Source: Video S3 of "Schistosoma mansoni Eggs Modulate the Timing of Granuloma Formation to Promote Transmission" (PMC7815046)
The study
The authors implant single S. mansoni eggs into the hindbrain ventricle of zebrafish larvae at 30 h post-fertilization and image the macrophage response by confocal microscopy in living, anaesthetised larvae.

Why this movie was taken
To look at the parasite larva (miracidium) inside eggs in contact with host macrophages, comparing an egg with an intact shell with one whose shell ruptured during or after implantation. Macrophages are red, probably Tg(mpeg1:Brainbow); in the first part they are overlaid on greyscale transmitted light, where the egg is the large dark oval. The intact egg was chosen within an organised granuloma (macrophage aggregate) at 5 days post-implantation. The parts appear one after another, with text fading over or between them; the text is the authors' interpretation. The age of the ruptured egg and its time after implantation are not stated. Time-lapses in the paper generally used 2.5-3 min intervals at 28°C; whether this holds for every part is unsure. A scale bar appears in the later part, length not known.

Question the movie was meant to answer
What is the state of the parasite inside the egg, and where are the macrophages relative to the shell, when the shell is intact or ruptured?

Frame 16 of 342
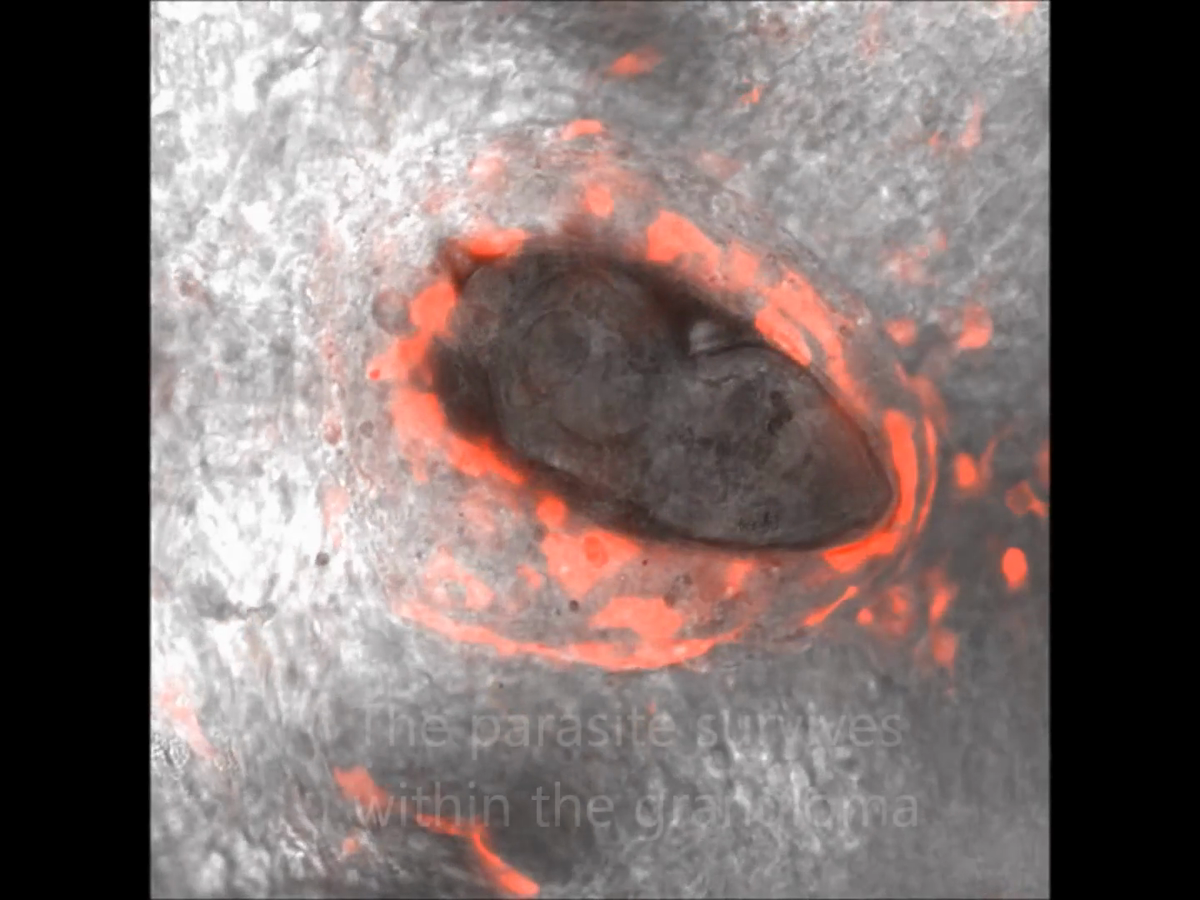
A Schistosoma egg holds a living larva, the miracidium, inside a hard shell of cross-linked protein. From other work, mature eggs secrete antigens, largely from the envelope around the larva, which leave through tiny pores in the shell (shown in S. japonicum, PMC2575399) and draw in macrophages, which pack together into a granuloma. The granuloma confines the egg and its toxic products, and in mammals it also helps eggs cross the gut wall. Larval zebrafish have no adaptive immunity yet, so this response is innate (PMC7845976). The movie asks whether the shell separates parasite from macrophages, and what happens to both once it breaks.

Here, five days after implantation, macrophages have enclosed an intact egg. The focus first lies to one side of the egg's middle, where well-defined macrophages overlap the shell's margin all round, then moves to the midplane. There they press against much of the shell, flattened into thin curved layers around its narrower end and more rounded and loosely spaced elsewhere. Others line the granuloma's outer edge; the pale material between could be macrophages with weak label, other cells or fluid. Scattered macrophages in the surrounding tissue could be recruits or residents. At the midplane no macrophage signal is evident within the egg, which suggests that the shell is excluding them. Inside, rounded bodies and a curved, smooth boundary suggest an organised larva rather than debris, but only movement could show that it is alive, as the caption claims.

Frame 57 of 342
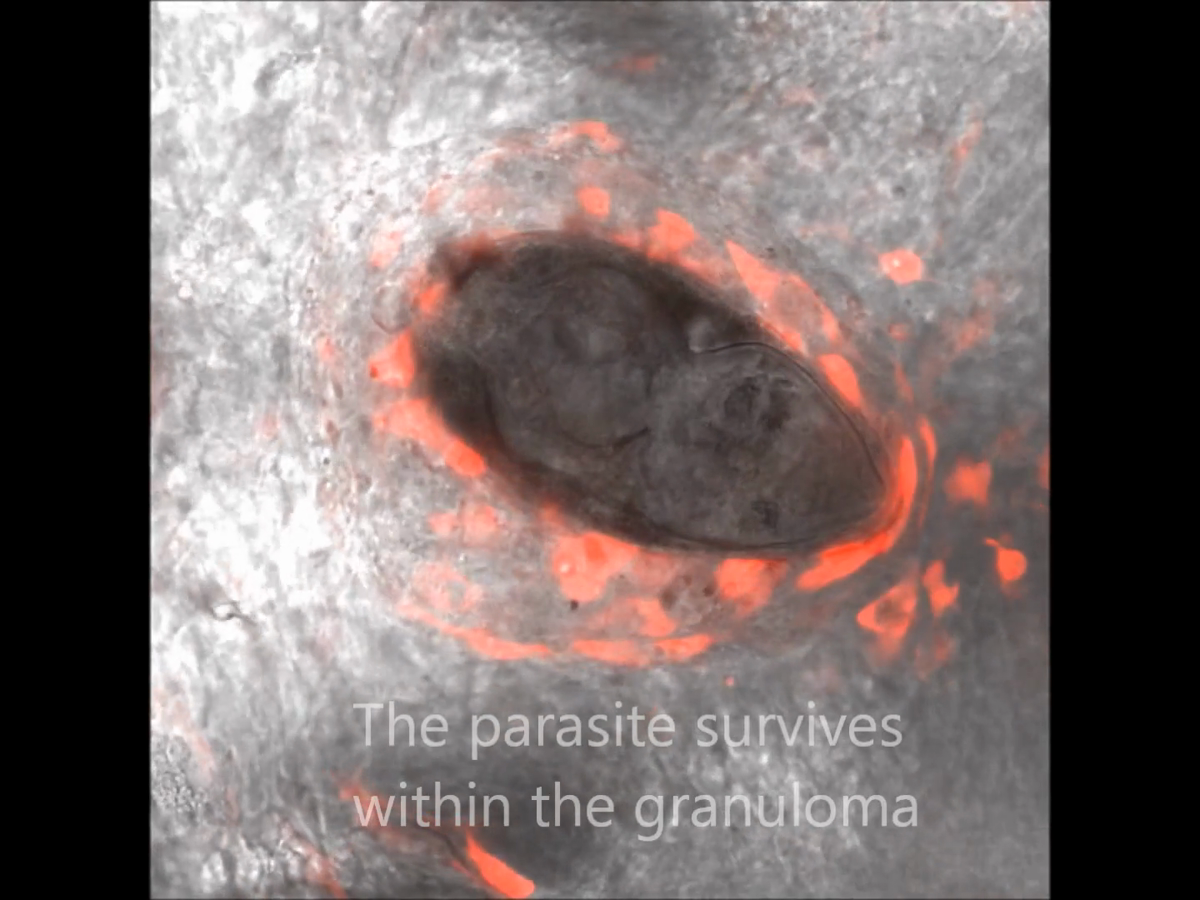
The intact egg is enclosed by macrophages in three dimensions, and little in this interval can be read as cell behaviour over time. The view sweeps through focal depth and then starts again: macrophages and larval structures return to the same arrangement together, so their apparent shifts are not migration or parasite movement. The washed-out views in between dissolve the far end of the depth series into its near end, so macrophages from two levels are laid over one another.

The depth views strengthen the case for a cuff. Macrophages border the shell at several levels, and flattened cells curve around its narrow end. On the near side well-defined cells overlap the shell's margin all round, while toward the far side a diffuse signal covers the narrow end, probably from cells curving over the shell there, not from cells that have entered.

Inside, the larva keeps a smooth boundary, rounded compartments and a dark granular cluster, perhaps glandular or neural tissue. Such order, with no sign of macrophages among it where it is sharp, fits a protected parasite. It supports the caption's claim of survival, but does not prove it without true movement.

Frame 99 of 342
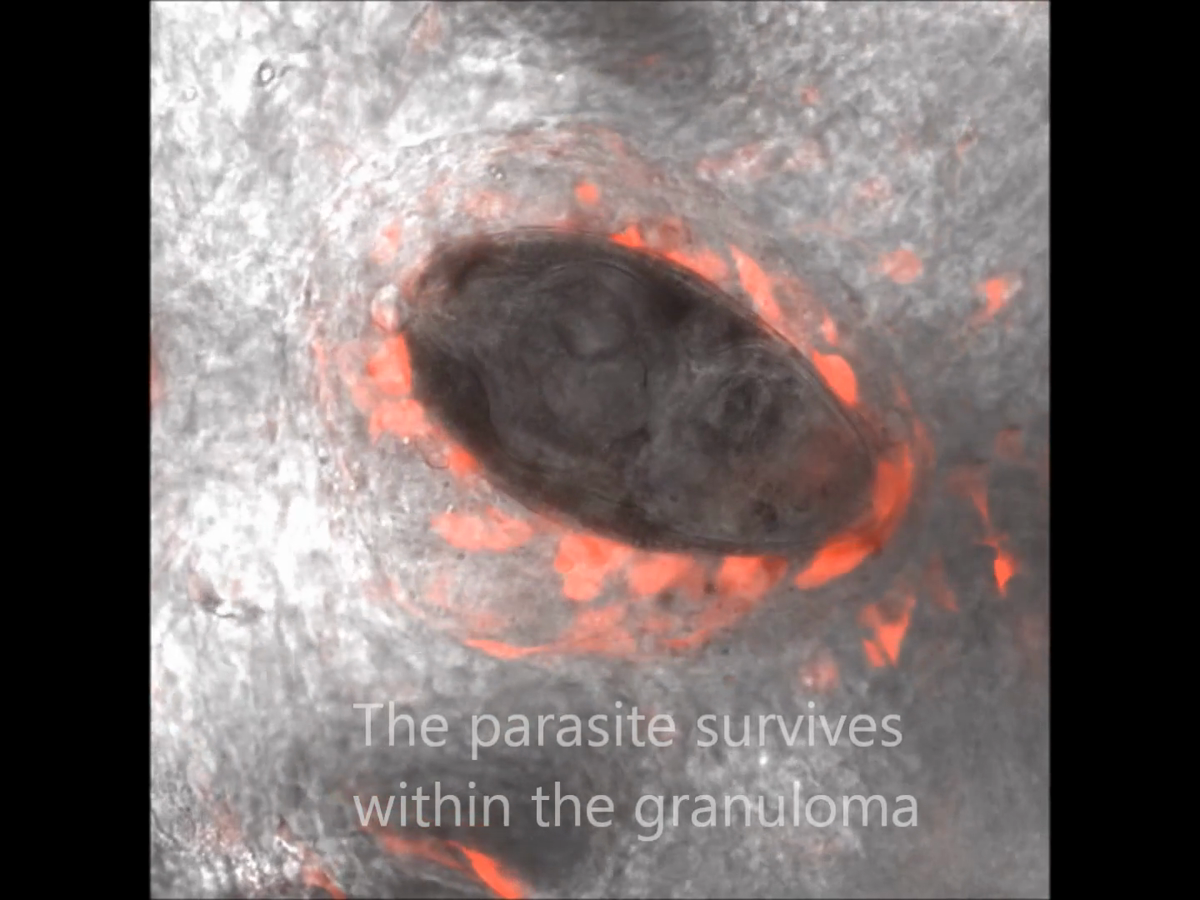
The granuloma shows no change over time here. The same depth series runs again, with macrophages and larval structures leaving and regaining the same arrangement together, so this is still not evidence of recruitment, migration or larval movement.

The depth views do refine the shape of the cuff. Macrophages border the shell around its midplane. At the near end of the series sharp cells lie over the shell's margin around nearly the whole egg, and toward the far end diffuse signal covers mainly the narrow end; the two dissolve into each other between passes, so the signal that seems to spread over the egg there combines both levels. Where the larva is sharp, its interior shows no distinct macrophages. Together this suggests cells wrapping over the shell rather than crossing it. Larval compartments remain visible even toward the ends of the series, so the planes probably never reach the shell's uppermost and lowermost surfaces, and the bare middle does not tell us whether macrophages cover them.

The larva's smooth boundary and compartments reappear intact, arguing against advanced breakdown. A recently dead larva could look similar, so survival remains the authors' interpretation.

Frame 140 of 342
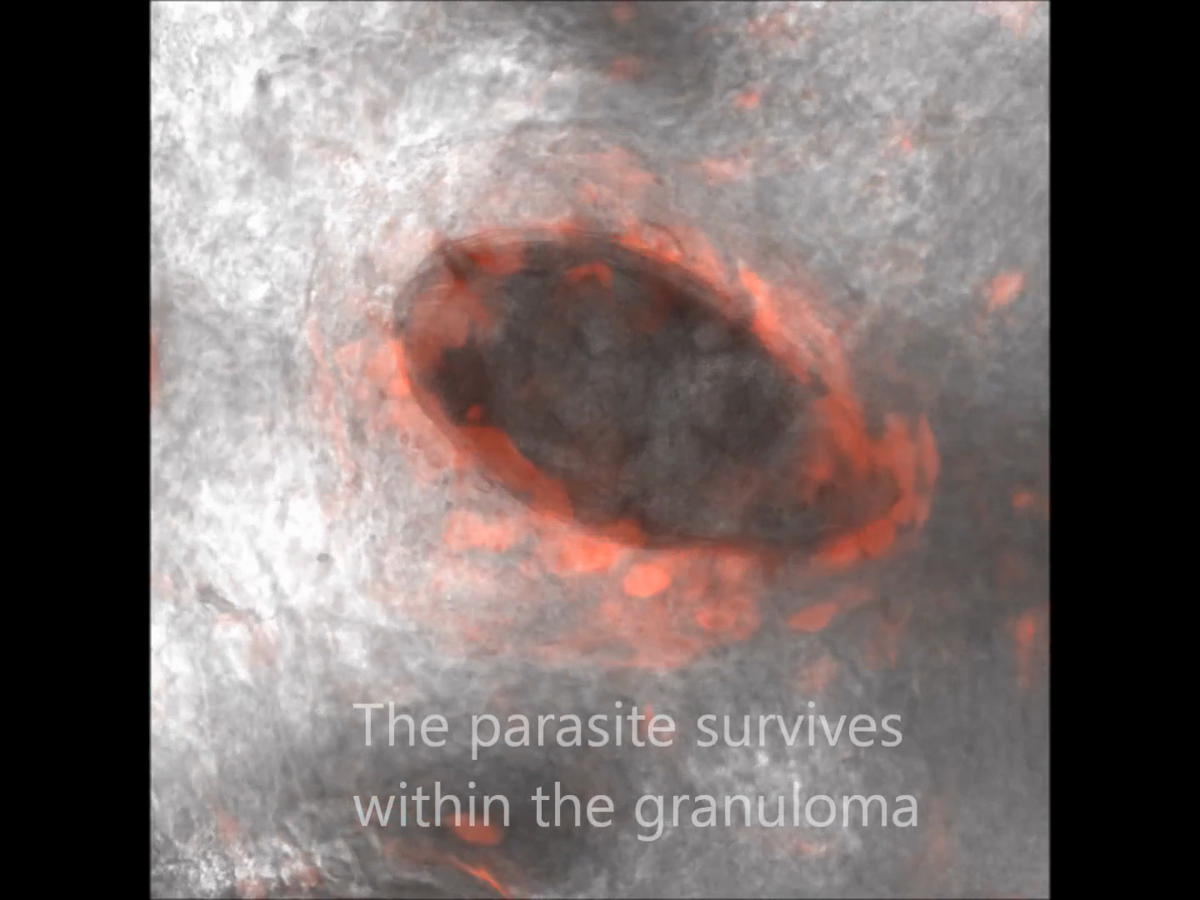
The granuloma again shows no change over time. The same recording of the depth series is replayed, returning the macrophages and larval structures to an identical arrangement, so the spread of macrophage signal over the egg's silhouette is not an invasion, and the replay cannot test whether the larva moves.

At the end of this interval the far and near levels are dissolving into each other, so the picture is no single slice through the granuloma. Its almost continuous rim of macrophages over the blunt end and flanks belongs to the near levels, where the shell's outline is narrower than at the midplane and the cells hug it. The more diffuse patch at the narrow end comes mainly from the far levels. Both are gone from most of the interior when the larva is sharp, so these macrophages most likely lie on the shell's curved surface, on either side of the larva. The bare middle remains uninformative for the reason already given.

A small dark point beside macrophages near the blunt end may be the lateral spine typical of S. mansoni eggs.

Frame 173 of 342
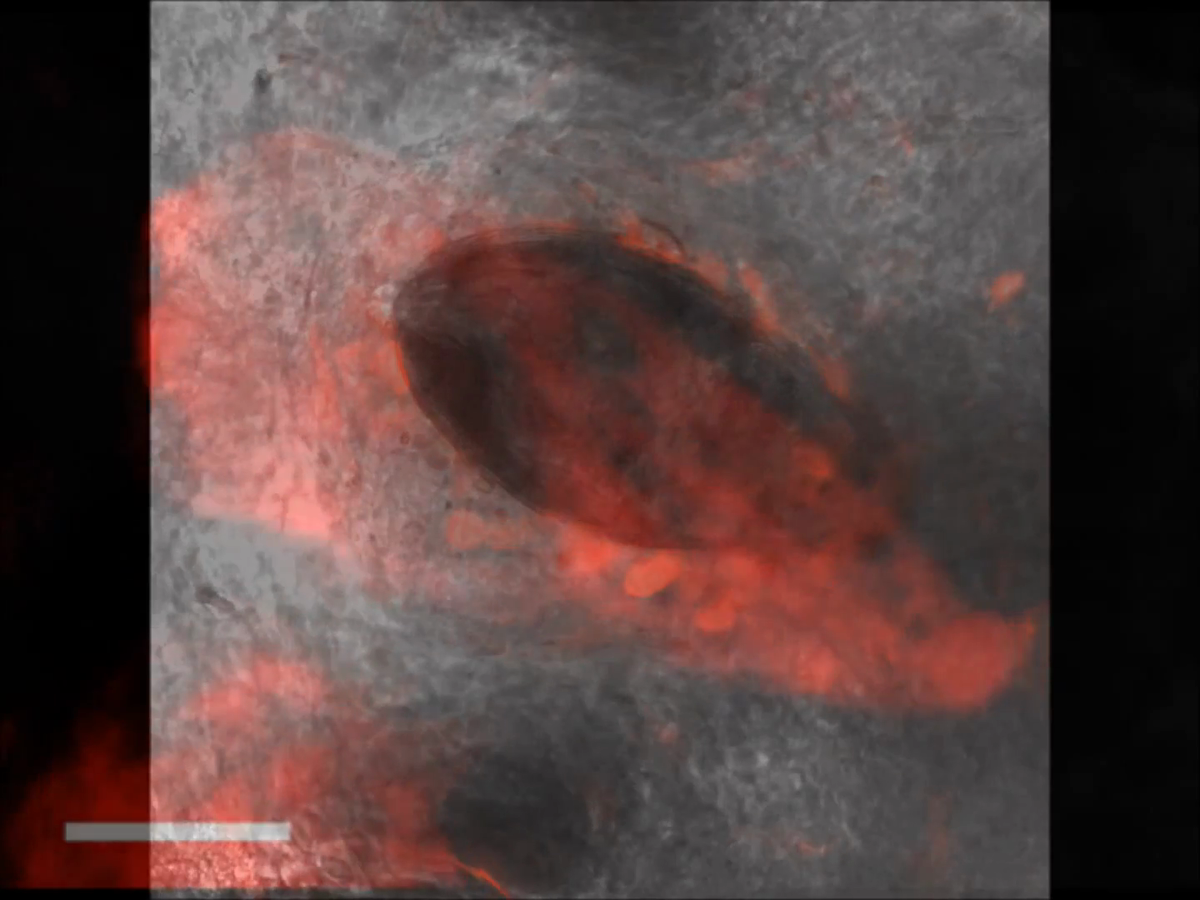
The macrophages have not invaded the intact egg: one recording is dissolving into another, and the broad signal now lying across the shell belongs to a second host response. It extends past the edge of the first transmitted-light field, which cells in that recording could not do.

Before the switch, the depth sweep passed once more through the midplane and gave a clear view of the barrier. Macrophages were flattened directly against the shell's narrow end, while its outline stayed continuous and no distinct macrophage appeared among the larva's rounded compartments. This supports exclusion by an intact shell. The larva's changing detail still tracks focus, so its survival remains unproven by movement.

The incoming macrophages form broad, nearly confluent masses with few visible cell borders, unlike the thin cuff. This is probably the ruptured egg, where leaked antigen and exposed parasite tissue could draw in a denser aggregate. Confluence alone does not report rupture, though: in this model, epithelioid macrophages around implanted eggs commonly lose their visible boundaries (PMC7845976). Overlapping cells through depth could also look confluent, and the blend hides whether any lie inside a shell.

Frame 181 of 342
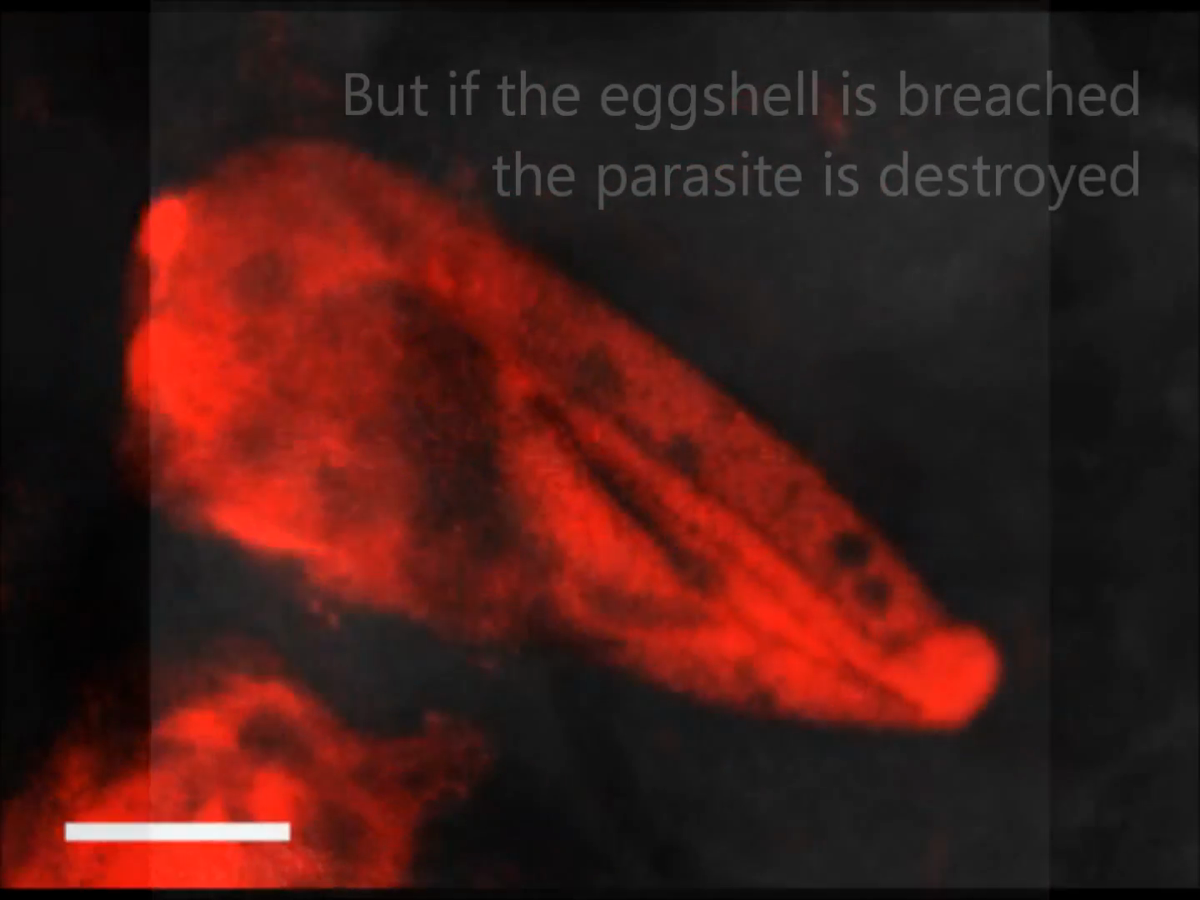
Macrophages now appear to fill a ruptured egg instead of just surrounding it. As the intact-egg recording fades out, their signal forms a long, tapering body with one smooth, nearly straight flank and a blunt tip, as if cells were packed against the inside of a stiff shell. At the wider end the mass broadens and becomes irregular, probably where cells inside join those outside through the breach. The shell itself is not visible, so its position is inferred from this shape.

Dark lengthwise clefts and round holes interrupt the signal. They could be folds of collapsed shell, parasite remnants, vacuoles or unlabelled cells, but nothing resembles the intact larva's ordered compartments. Without a transmitted-light view of the egg, the caption's claim of destruction remains an inference, and egg autofluorescence could add to the signal.

The clefts and holes seem to sharpen here mainly because the overlying intact egg is fading; they were already part of the macrophage mass, so this is not cells opening gaps, and entry itself was not seen. A breach probably exposes parasite tissue to macrophages that can then engulf it.

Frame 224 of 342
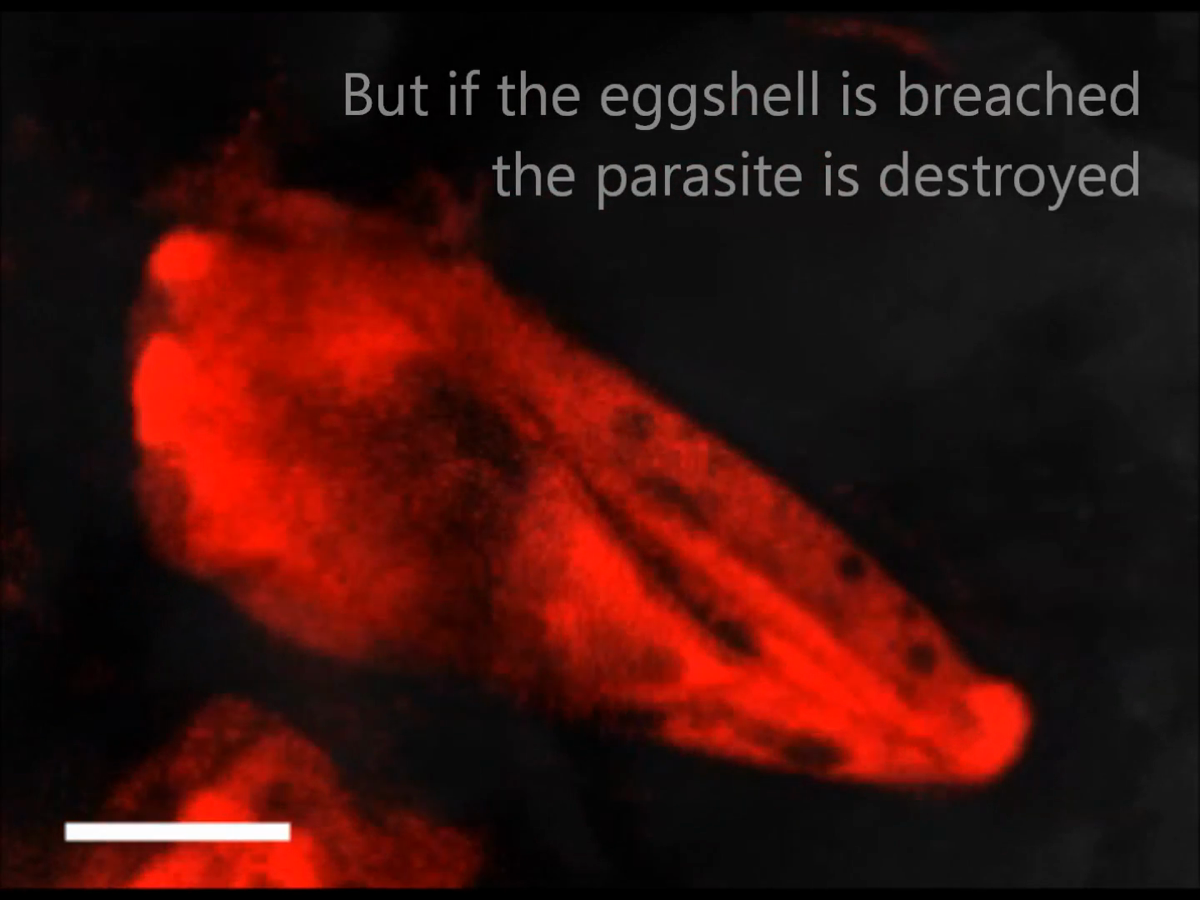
The macrophages inside the ruptured egg look alive and active. The packed mass keeps its tapering outline, consistent with confinement by a stiff shell, while its contents rearrange. As the whole egg drifts slightly, round unlabelled compartments beneath the straight flank change in number, size and spacing, and one appears at the blunt tip and is then lost. The lengthwise clefts persist but widen and narrow, so they may be boundaries between elongated cells or shell folds that the cells press against. Because this framework stays recognisable, internal movement now explains the changes better than a focus sweep, though small depth shifts could contribute.

The round compartments are most likely vacuoles or phagosomes that exclude the cytoplasmic label, as expected of macrophages digesting engulfed material, but parasite fragments or unlabelled cells remain possible. At the wide end the dark region changes shape and ragged processes become clearer outside, suggesting an active surface near the presumed breach. No organised larva is recognisable, which fits destruction that happened before this recording.

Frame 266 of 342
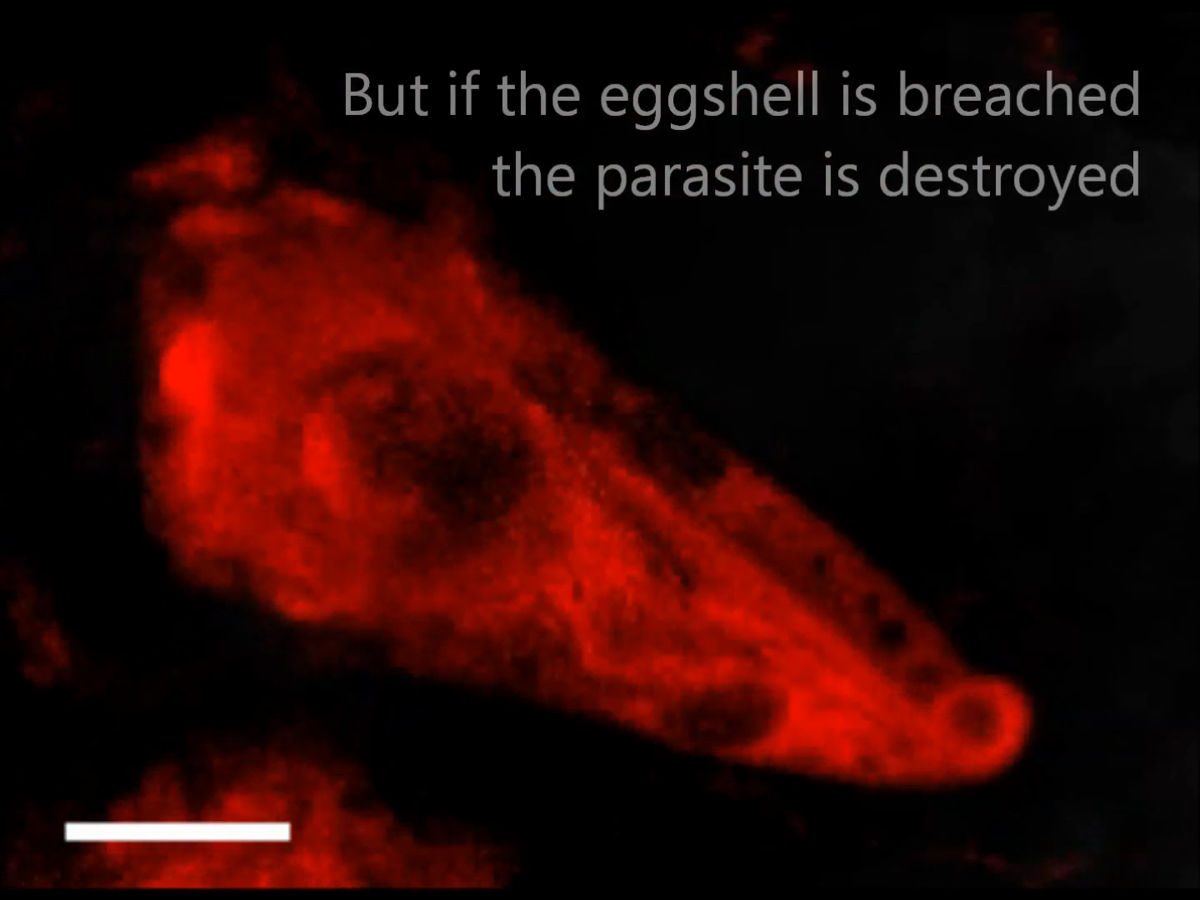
The macrophages in the ruptured egg keep remodelling their interiors while the mass holds its tapering shape. A round compartment opens at the blunt tip about midway through the interval and is still open at its end, leaving labelled cytoplasm as a ring around it. Along the lower flank, several small compartments give way to one larger oval. This would fit phagosomes or vacuoles fusing during digestion, but no merger can be followed, and a shift in depth could swap one for another. Small compartments under the straight flank fade from view and then return, one angular space there opening briefly near the end, while the lengthwise clefts become narrower and less distinct, which favours changeable gaps between cells over fixed shell folds.

At the wide end, the dark region becomes rounder and is rimmed by macrophage signal. It may be a parasite remnant being enclosed, a large vacuole or unlabelled cells. The mass also dims by about a quarter, but the faint image of the surrounding tissue fades with it, partly in one step, so a change in focus, illumination or display is likelier than macrophage loss or bleaching alone. Still, no organised larva appears, and digestion itself remains inferred.

